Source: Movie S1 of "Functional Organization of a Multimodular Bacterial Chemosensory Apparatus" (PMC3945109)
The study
M. xanthus is a rod-shaped soil bacterium that moves on surfaces without flagella. It has eight predicted chemosensory systems and 21 chemoreceptors (MCPs). The authors delete the genes, compare the protein sequences and tag the receptors with a fluorescent protein to ask which receptors work with which system.

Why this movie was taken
It is part of the live imaging of the tagged receptors. The cells express Mcp7, a receptor with no predicted transmembrane domain, encoded in the che7 operon, fused to eGFP at its own chromosomal locus. The single greyscale panel is taken to be GFP fluorescence: brighter means more Mcp7-GFP. Vegetative or starved cells were imaged on a thin agar pad with a 100x objective; which condition applies here is not stated. Typical movies in the study had a frame every 30 s for 20 min or every 5 s for 3 min; which applies to these 22 frames is not stated. No clock or scale bar is seen in the frames checked.

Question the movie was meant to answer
Where in the cell is Mcp7-GFP, and does its distribution change over time?

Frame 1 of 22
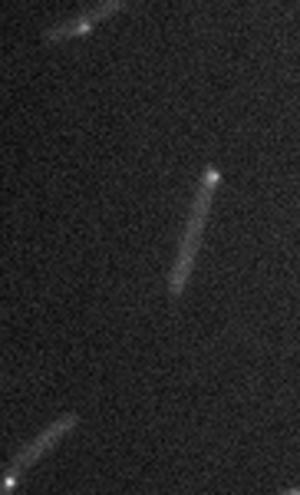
Mcp7 is probably a soluble receptor, since it has no predicted transmembrane domain, and here each *M. xanthus* cell gathers much of it into one compact cluster. In other bacteria, chemoreceptors pack into arrays with the kinase CheA and the adaptor CheW, so that many receptors jointly control kinase activity. Membrane receptors often cluster at the poles, whereas some soluble receptors form clusters in the cytoplasm. Mcp7 probably works with the Che7 proteins encoded in its operon, although its signal and the system's output cannot be read from this movie. Because eGFP is fused at the native locus, the brightness should approximate normal receptor levels.

In the central cell, the only whole one in view, a single Mcp7-GFP focus sits at or very near one pole, and the opposite pole has none. The cell at the upper edge carries its focus well in from its visible end, so the cluster is not strictly polar. The third cell's focus lies where the frame cuts the cell off, so its relation to the pole is uncertain. The dim glow along each rod could be unclustered Mcp7-GFP or autofluorescence. The following frames test whether the cluster stays anchored, wanders, splits or changes poles, perhaps as cells move or reverse.

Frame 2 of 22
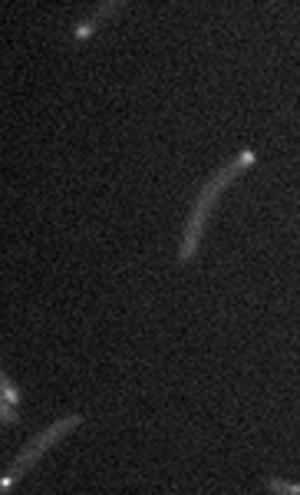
The central cell glides with its Mcp7-GFP-bearing pole in front, and the cluster travels with that pole rather than being left behind. It advances about a third of its length, its front bending to a new heading while its rear follows the track of the body. An isolated cell on agar probably uses the Agl-Glt gliding machinery, although type IV pili cannot be excluded. *M. xanthus* usually glides a few micrometres per minute, so this step fits the 30 s interval better than 5 s.

The upper cell behaves differently: its visible end withdraws toward the edge of the field while its focus barely moves relative to the agar, so the cluster now sits at or near that trailing end. The cluster has therefore probably shifted within the cell, which argues against a fixed anchor, unless the dim tip in frame 1 belonged to a second cell. With one cluster leading and another trailing, Mcp7 does not simply mark the front. The lower-left cell hardly moves.

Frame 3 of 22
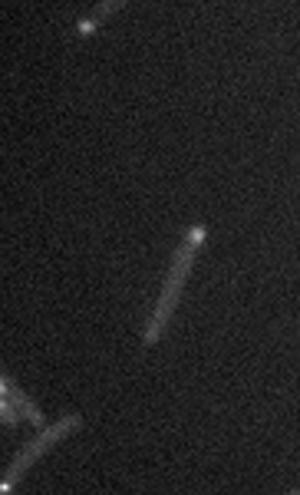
The central cell has reversed: it now glides with its cluster-free pole in front and the Mcp7-GFP focus at the rear. It backs along its own axis by roughly two-thirds of its length, so that the focus now lies within about a quarter of a cell length of where the opposite pole was. *M. xanthus* reverses without turning around. In other work the Frz pathway triggers this by switching the polarity regulators MglA and MglB between poles, though the trigger here is unknown. Mcp7 does not follow that switch: its single cluster stays at the same physical pole, so in this cell it was not repositioned with the leading-lagging axis. Such a long step, made despite the reversal, makes a 5 s interval very unlikely.

At the left edge, a cell extends a pole without a bright focus to the lower-left cell, while two foci remain near the edge, their cell assignment unclear. The upper cell's focus stays near its end and shifts only slightly.

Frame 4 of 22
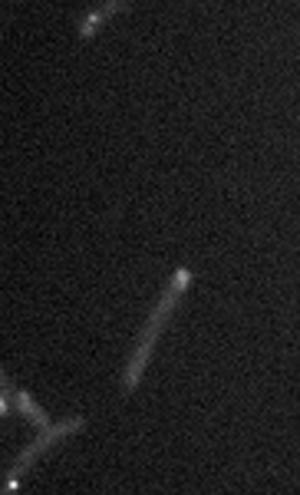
In the upper cell the Mcp7 cluster again changes place relative to the pole. Its brightest focus now lies a short way in from the visible end, with a dimmer patch between the focus and the tip. This supports a cluster that can shift within the cytoplasm rather than one locked to the pole. The dimmer patch could be a fragment that separated, a smaller second cluster, or one cluster that moved during the exposure, and one frame cannot tell these apart.

The central cell keeps gliding in its post-reversal direction by about a third of its length, with Mcp7 still at the trailing pole, so the new polarity has persisted and the cluster has not relocated.

At the left, the neighbour moves into contact with the flank of the lower-left cell. A diffuse focus sits at its rear visible end, probably one of the two edge foci seen before. The lower-left cell's bright focus is now clear of the edge, but a dim glow like that of the cell body continues beyond it. The cluster may therefore lie inside the cell rather than at the hidden pole.

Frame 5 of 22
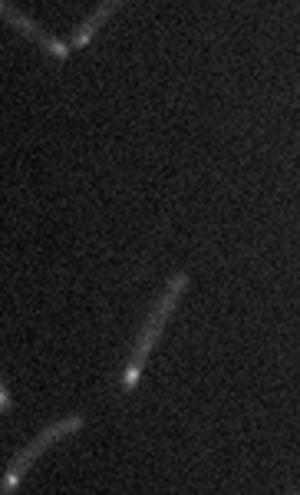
The central cell moves its Mcp7 cluster from one pole to the other in a single interval. Its outline and both poles lie almost where they were, but the bright focus has left the formerly trailing pole and now sits just inside the formerly leading one, about three-quarters of a cell length away. Gliding or a U-turn would hardly restore the same outline, so the cluster is probably mobile in the cytoplasm. It may diffuse or be carried past the nucleoid as a unit, or disperse and reassemble; the transit itself was not captured. The stay at one pole through the earlier reversal was therefore not a permanent attachment. Whether this switch accompanies another reversal is unclear, because the cell shows almost no net movement.

The upper cell again has one focus, close to its tip, so any split was brief or only apparent. A new cell has glided in beside it, Mcp7 focus foremost. At the left, the neighbour has left the lower-left cell's flank, probably by reversing, while the lower-left cell keeps its cluster near the field edge.

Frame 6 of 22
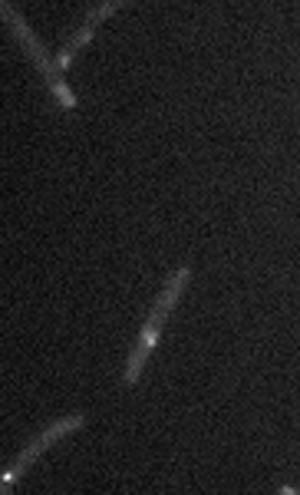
In the central cell, the Mcp7 cluster leaves the pole and settles near mid-cell, about 40% of the way along, while the rod itself shifts only slightly. A focus this compact in the cell interior favours movement as an intact unit, though dispersal and reassembly between frames is still possible. Mcp7 therefore has no obligatory polar anchor, and the cluster can occupy the region where the nucleoid normally lies. What drives the step is open. A large assembly diffusing slowly would not get this far, since *E. coli* aggregates of 50-270 nm radius diffuse at under 0.001 square micrometres per second (PMC3636022), so this cluster is either unusually free or moved by something. In *Rhodobacter*, a ParA-like protein, PpfA, positions cytoplasmic receptor clusters (PMC3964821), but nothing here shows active transport.

Of the two upper cells, the left one glides forward into contact with the other, its Mcp7 now a broad, dimmer patch behind the leading pole; loosening, focus and motion blur are all possible. Its neighbour advances less and shows a focus near its tip plus a fainter one behind, so a brief split is again possible. The lower-left cell barely moves and shifts its cluster little, so mobility differs between cells over this interval.

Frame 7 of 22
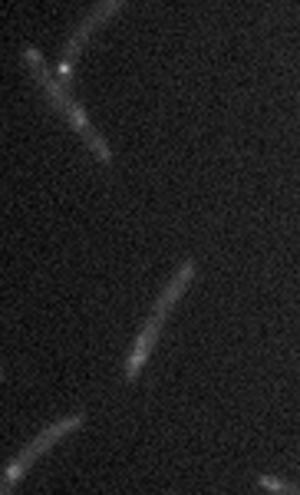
The left upper cell keeps gliding past its neighbour's tip, and its Mcp7 cluster slips back inside it. The leading pole advances about half a cell length, but the cluster advances only about half as far, so it ends roughly 40% of the cell length behind that pole. This is a second cell, and an actively gliding one, with Mcp7 in its interior. A dimmer patch at its now visible rear end could hold some Mcp7, but one frame cannot establish that.

In the almost stationary central cell, Mcp7 changes from a compact mid-cell focus to a dimmer, drawn-out patch toward the nearer pole. The array may have loosened, or a mobile cluster may have smeared during the exposure. The upper neighbour's focus is sharp, so general defocus is unlikely. Its single focus also makes lasting division of its cluster less likely.

The lower-left cell's cluster shifts slightly inward, so Mcp7 mobility does not require gliding. At the lower right a cell advances farther into view with Mcp7 near its leading end. It is probably the one whose bright focus showed at that edge at the start, then withdrew and returned in the last frame.

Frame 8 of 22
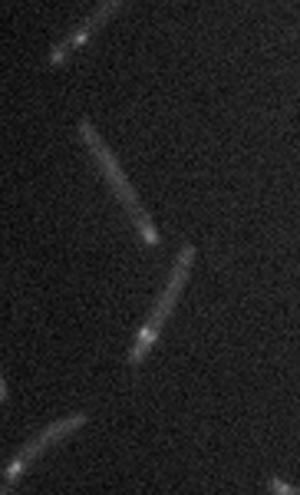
The gliding cell moves its Mcp7 cluster from the interior to the leading pole. The rod advances by about 0.7 of its length in the same direction and passes clear of its neighbour. Its focus, previously about 40% of the cell length behind that pole, now lies at the tip as a broad patch. The cluster therefore travelled faster than the cell body, which passive carriage by gliding cannot explain. Movement within the cytoplasm or dispersal and reassembly remain possible. The earlier glow at the rear pole does not persist, so it was probably not a stable second cluster.

In the central cell, which creeps with its Mcp7-rich half behind, the drawn-out patch gives way to a compact focus about a quarter of the way in, with fainter signal toward the rear pole. Any loosening was therefore brief, or the patch was smeared by motion.

The upper neighbour again shows two foci, the brighter one farther inside. Their recurrence suggests that Mcp7 can divide transiently between clusters and weakens the single-cluster reading of the last frame. The lower-left cell's cluster shifts a little farther in, about 0.6 cell length from the free pole, with dim cell body continuing beyond it to the field edge. It is therefore probably not at the hidden pole.

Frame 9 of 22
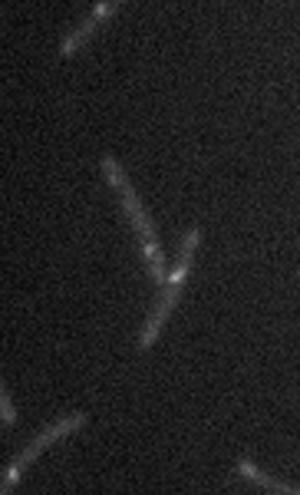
The central cell moves its Mcp7 cluster past mid-cell, from about a quarter of the way in from the rear pole to about 40% behind the leading pole. The rod itself creeps forward by little more than a tenth of its length, so gliding cannot account for the shift. The cluster remains bright and is slightly elongated, which favours a mobile assembly over complete dispersal, although the transit is unseen.

The gliding cell brings its leading pole against the central cell, where the two outlines meet beside this focus. It retains its own focus, now about a quarter of its length behind the tip, so the bright signal at the junction most likely belongs to the central cell, and nothing here indicates exchange. Its cluster reached the leading pole only briefly.

The upper neighbour withdraws, while its brighter focus moves deeper inside and a faint tip patch persists, consistent with unequal division of Mcp7. The lower-left cell keeps its cluster close to the field edge, while the lower-right cell glides farther in with its Mcp7 still near the front.

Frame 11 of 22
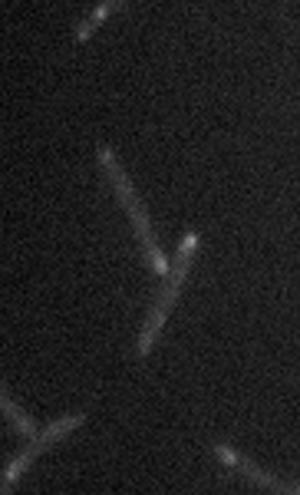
The central cell moves its Mcp7 cluster onto its upper pole while the rod hardly shifts. The compact focus goes from about 40% of the cell length away to roughly 30%, then covers the remaining distance in the second interval. These intermediate positions favour an intact assembly travelling in steps over dispersal and reassembly. Diffusion or directed movement could produce them. The cluster has now visited both poles and mid-cell.

The gliding cell first bends along the central cell's flank as its cluster reaches the leading pole, then backs off by about a fifth of its length, probably by reversing. Mcp7 stays at the now trailing pole, so its location again does not mark polarity. Contact may have prompted the reversal, but one coincidence cannot show that.

The upper neighbour withdraws past its brighter focus, which barely moves relative to the agar and so ends nearer the tip; the tip patch persists, supporting unequal division of Mcp7. In the lower-right cell a second bright signal appears briefly at the field edge behind the front cluster, perhaps another cluster in the same cell. The left-edge cell again touches the lower-left cell, whose cluster remains close to the field edge.

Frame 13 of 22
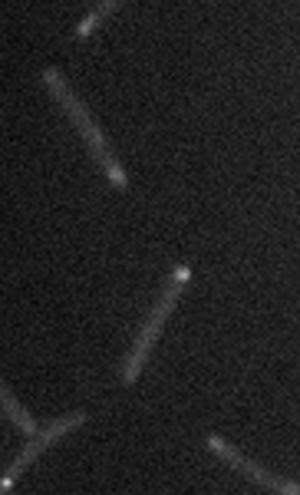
Four cells now hold an Mcp7 cluster at or near a visible pole, so poles may be favoured resting places, although earlier excursions rule out permanent anchoring. Exclusion of a large assembly by the nucleoid is a plausible cause, but the nucleoid is not labelled. The rule is not strict even here: a second Mcp7 signal comes into view at the field edge, about 0.7 cell length behind the lower-right cell's front pole, in that cell or in one overlapping it.

The gliding cell has clearly reversed. It backs away slowly, then by about half its length in the second interval, with Mcp7 near its trailing pole. The central cell moves the opposite way by about a fifth of its length, probably also after reversing, and its cluster stays at the trailing pole. Separation after contact in both cells could be coincidental.

In the upper cell, two foci become one near the tip within one interval, while the tip barely moves. The single focus is about as bright in total as the two together, so the fragments probably coalesced and the division was not lasting. The lower-right cell's front cluster also shifts to its tip. The lower-left cell's focus sharpens again without gaining total signal, so compaction, less motion or a shift into focus explains it better than added Mcp7.

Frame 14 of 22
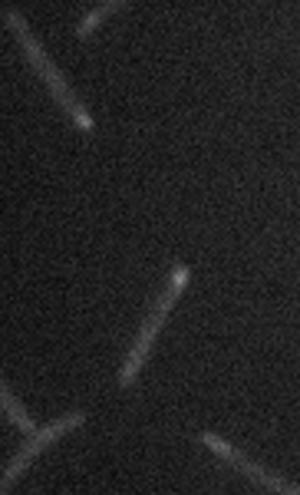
The reversed gliding cell keeps its new polarity, advancing again by about half its length with Mcp7 at the trailing pole, so the cluster is retained there during sustained gliding. Mcp7 also stays at the upper pole of the central cell, which hardly moves. The glide reported there in the last note has not continued, so its supposed reversal remains unconfirmed.

In the lower-left cell, the intense Mcp7 focus disappears from view although the free pole does not move. Gliding therefore did not carry it away. The focus was already moving toward the field edge and the cell body continues to that edge, so a further shift out of view is the simplest reading; loss of focus or dispersal is also possible.

The lower-right cell creeps forward with its Mcp7 signal slightly behind the tip, a small slip consistent with loose retention. Mcp7 signal also dims in the central and upper cells. It does not dim in the gliding cell, and neither the foci nor the central rod broaden clearly, so a change of focus across the whole field is not well supported. Small movements of each cluster in depth or during the exposure are as likely, and coordinated disassembly is not shown.

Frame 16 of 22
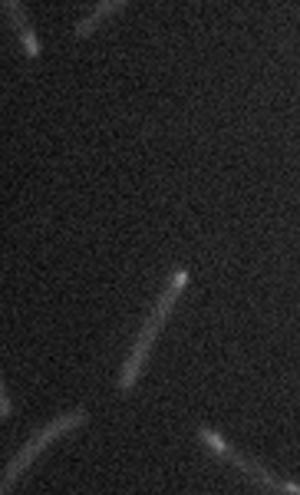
Mcp7 in the lower-right cell now clearly occupies two well-separated foci. The front pole stays almost still while a compact focus appears about half a cell length behind it, leaving only a dim patch near the tip. One interval later, the front focus is bright again and another lies about 0.8 cell length back, at the field edge. A signal was glimpsed at that edge twice before, so the rear focus is probably a second cluster moving in and out of view rather than a fresh division of the front one. Exchange of Mcp7 between the two, or an overlapping cell beyond the edge, cannot be excluded.

In the nearly stationary upper cell, the focus moves inward and then disappears from view, most likely past the edge, so its polar stay was brief.

The gliding cell keeps its reversed direction but slows, with Mcp7 still at the trailing pole, and the central cell retains its polar cluster. The left-edge neighbour withdraws, breaking contact with the lower-left cell, which still shows no focus. Mcp7 mobility thus differs between cells and does not depend on gliding.

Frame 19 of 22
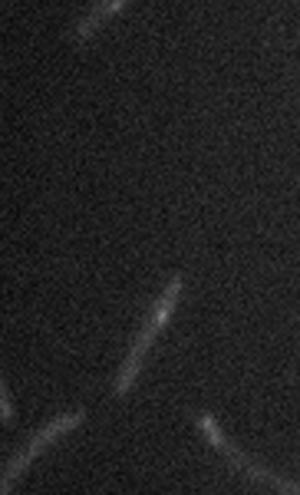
The central cell's Mcp7 cluster leaves the upper pole after a long stay. It remains there for two more intervals, then appears about a third of the cell length inward as a compact focus, while the rod hardly shifts and the pole keeps no focus. During that stay its position varied by no more than 4% of the cell length per interval, whereas it had shifted by 7 to nearly 80% in each interval before. This is hard to reconcile with one freely diffusing state and suggests reversible retention, by a polar partner or by trapping in the nucleoid-free pole.

In the upper cell, Mcp7 reappears at the field edge after two further frames without a focus, which supports movement out of view rather than dispersal. The lower-right cell's rear focus first moves to about two-thirds of a cell length behind the front pole, with more signal at the field edge behind it, then is lost as the front focus brightens. The front and rear clusters may have coalesced, but the rear focus could also have moved back past the edge or defocused.

The gliding cell keeps its direction and leaves the field, with Mcp7 at its trailing pole when last seen. The lower-left cell still shows no focus.

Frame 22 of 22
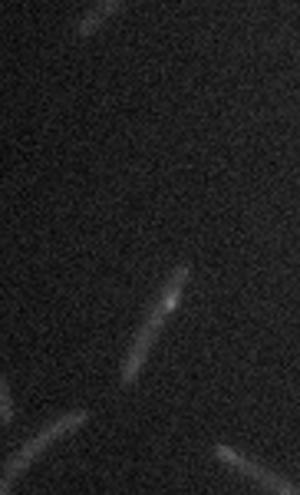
The central cell now holds its Mcp7 cluster in the cell interior, about 30% of the cell length from the upper pole, through all three intervals. In the last one the rod creeps by about a tenth of its length and the cluster goes with it. Pauses are therefore not confined to poles. The edge of the nucleoid may transiently trap the assembly there. The cluster moves by only about 2% of the cell length per interval, so a stay like this would be unlikely by chance if it were as mobile as in its earlier shifts.

The lower-right cell backs toward the field edge, probably after reversing. A second focus reappears about 0.7 cell length from its visible pole, then as a faint patch at 0.35, then at 0.6, which weakens the coalescence suggested in the last note: two clusters may persist, one sometimes hidden. The lower-left cell still shows none.

Overall, Mcp7 forms mobile cytoplasmic clusters that visit poles and interior, without consistently following cell polarity. They alternate large shifts with pauses. The movie does not settle whether diffusion, active positioning or reassembly drives the shifts, and it does not reveal Che7 signalling.

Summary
Mcp7, a predicted soluble chemoreceptor, gathers into compact cytoplasmic clusters, probably arrays with Che7 partners. Cells glide 0.3-0.7 of their length per frame at full pace. At the usual speed of about 4 micrometres per minute for a cell some 7 micrometres long (PMC4014417), this rules out 5 s intervals and fits 30 s or longer. Times below assume 30 s (about 10.5 min in total) and could be underestimates.

The central cell carried its cluster at the leading pole (frame 2, 0.5 min), then kept it at the same physical pole after reversing (frame 3, 1 min). The cluster then appeared at the opposite pole (frame 5, 2 min), went to mid-cell (frame 6, 2.5 min) and crossed in steps to the upper pole (frames 8-11, 3.5-5 min). It stayed there until frame 18 (8.5 min), then lay about 30% inward (frames 19-22, 9-10.5 min).

A second cell glided in, moved its cluster within its body (frames 6-11), reversed and left with Mcp7 trailing. Two other cells sometimes showed two foci. The lower-left cell kept a focus near the field edge, with cell body visible beyond it, until frame 13 (6 min), then showed none, probably because the focus moved out of view. What drives the movements is not settled.

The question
Mcp7-GFP forms one or occasionally two cytoplasmic clusters that occupy either pole or the interior, and their positions change over time. The movie answers this clearly for clustering and mobility. The best evidence is the central cell: pole (frame 1), opposite pole (5), interior (6 and 8), upper pole (11-18) and interior again (19-22), with several shifts while the rod barely moved. The second cell in frames 7-9 agrees. In the companion movies, DifA-GFP and McpM-GFP instead form several small foci along each cell, so one or two large clusters are not what every receptor-GFP fusion gives.

The answer is partial for cluster number, polar preference and mechanism: few cells are whole, foci can leave the field or focal plane, and no nucleoid or membrane is marked. An effect of the eGFP tag on clustering cannot be excluded. Later dimming may be bleaching, so it does not show Mcp7 loss.

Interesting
First, Mcp7 position is uncoupled from motility polarity: the cluster stays at the same pole through reversals (central cell, frame 3; second cell, frames 11-13) yet moves without gliding. I am fairly confident, from few reversals. Co-imaging Mcp7 with MglA or RomR, in wild type and *frz* mutants, would test it.

Second, the central cell's cluster alternates large shifts (7 to nearly 80% of the cell length per frame, frames 4-11) with pauses in which it moves 4% or less, at the pole (11-18) and inside (19-22). One freely diffusing state fits this poorly. Crossing a cell in one interval is also far faster than diffusion of large *E. coli* aggregates (PMC3636022). By contrast, clusters of FrzCD in the same species bind the nucleoid and stay within 5% of the cell length (PMC5716589). Retention at the nucleoid edge or pole, a ParA-like system as in *Rhodobacter* (PMC3964821), and dispersal with reassembly are all guesses. Fast tracking with labelled nucleoids, plus deletion of ParA-like candidates, could separate these.

Third, clusters may divide and rejoin: the upper cell shows two foci (8-11) that become one of similar total brightness (12-13). The lower-right cell shows two intermittently (15-22), but signal at its field edge in frames 10 and 13 suggests that a second cluster was already there. Confidence is low to moderate, because foci can be hidden. Z-stacks at short intervals and photoconvertible Mcp7 would show whether material is exchanged.

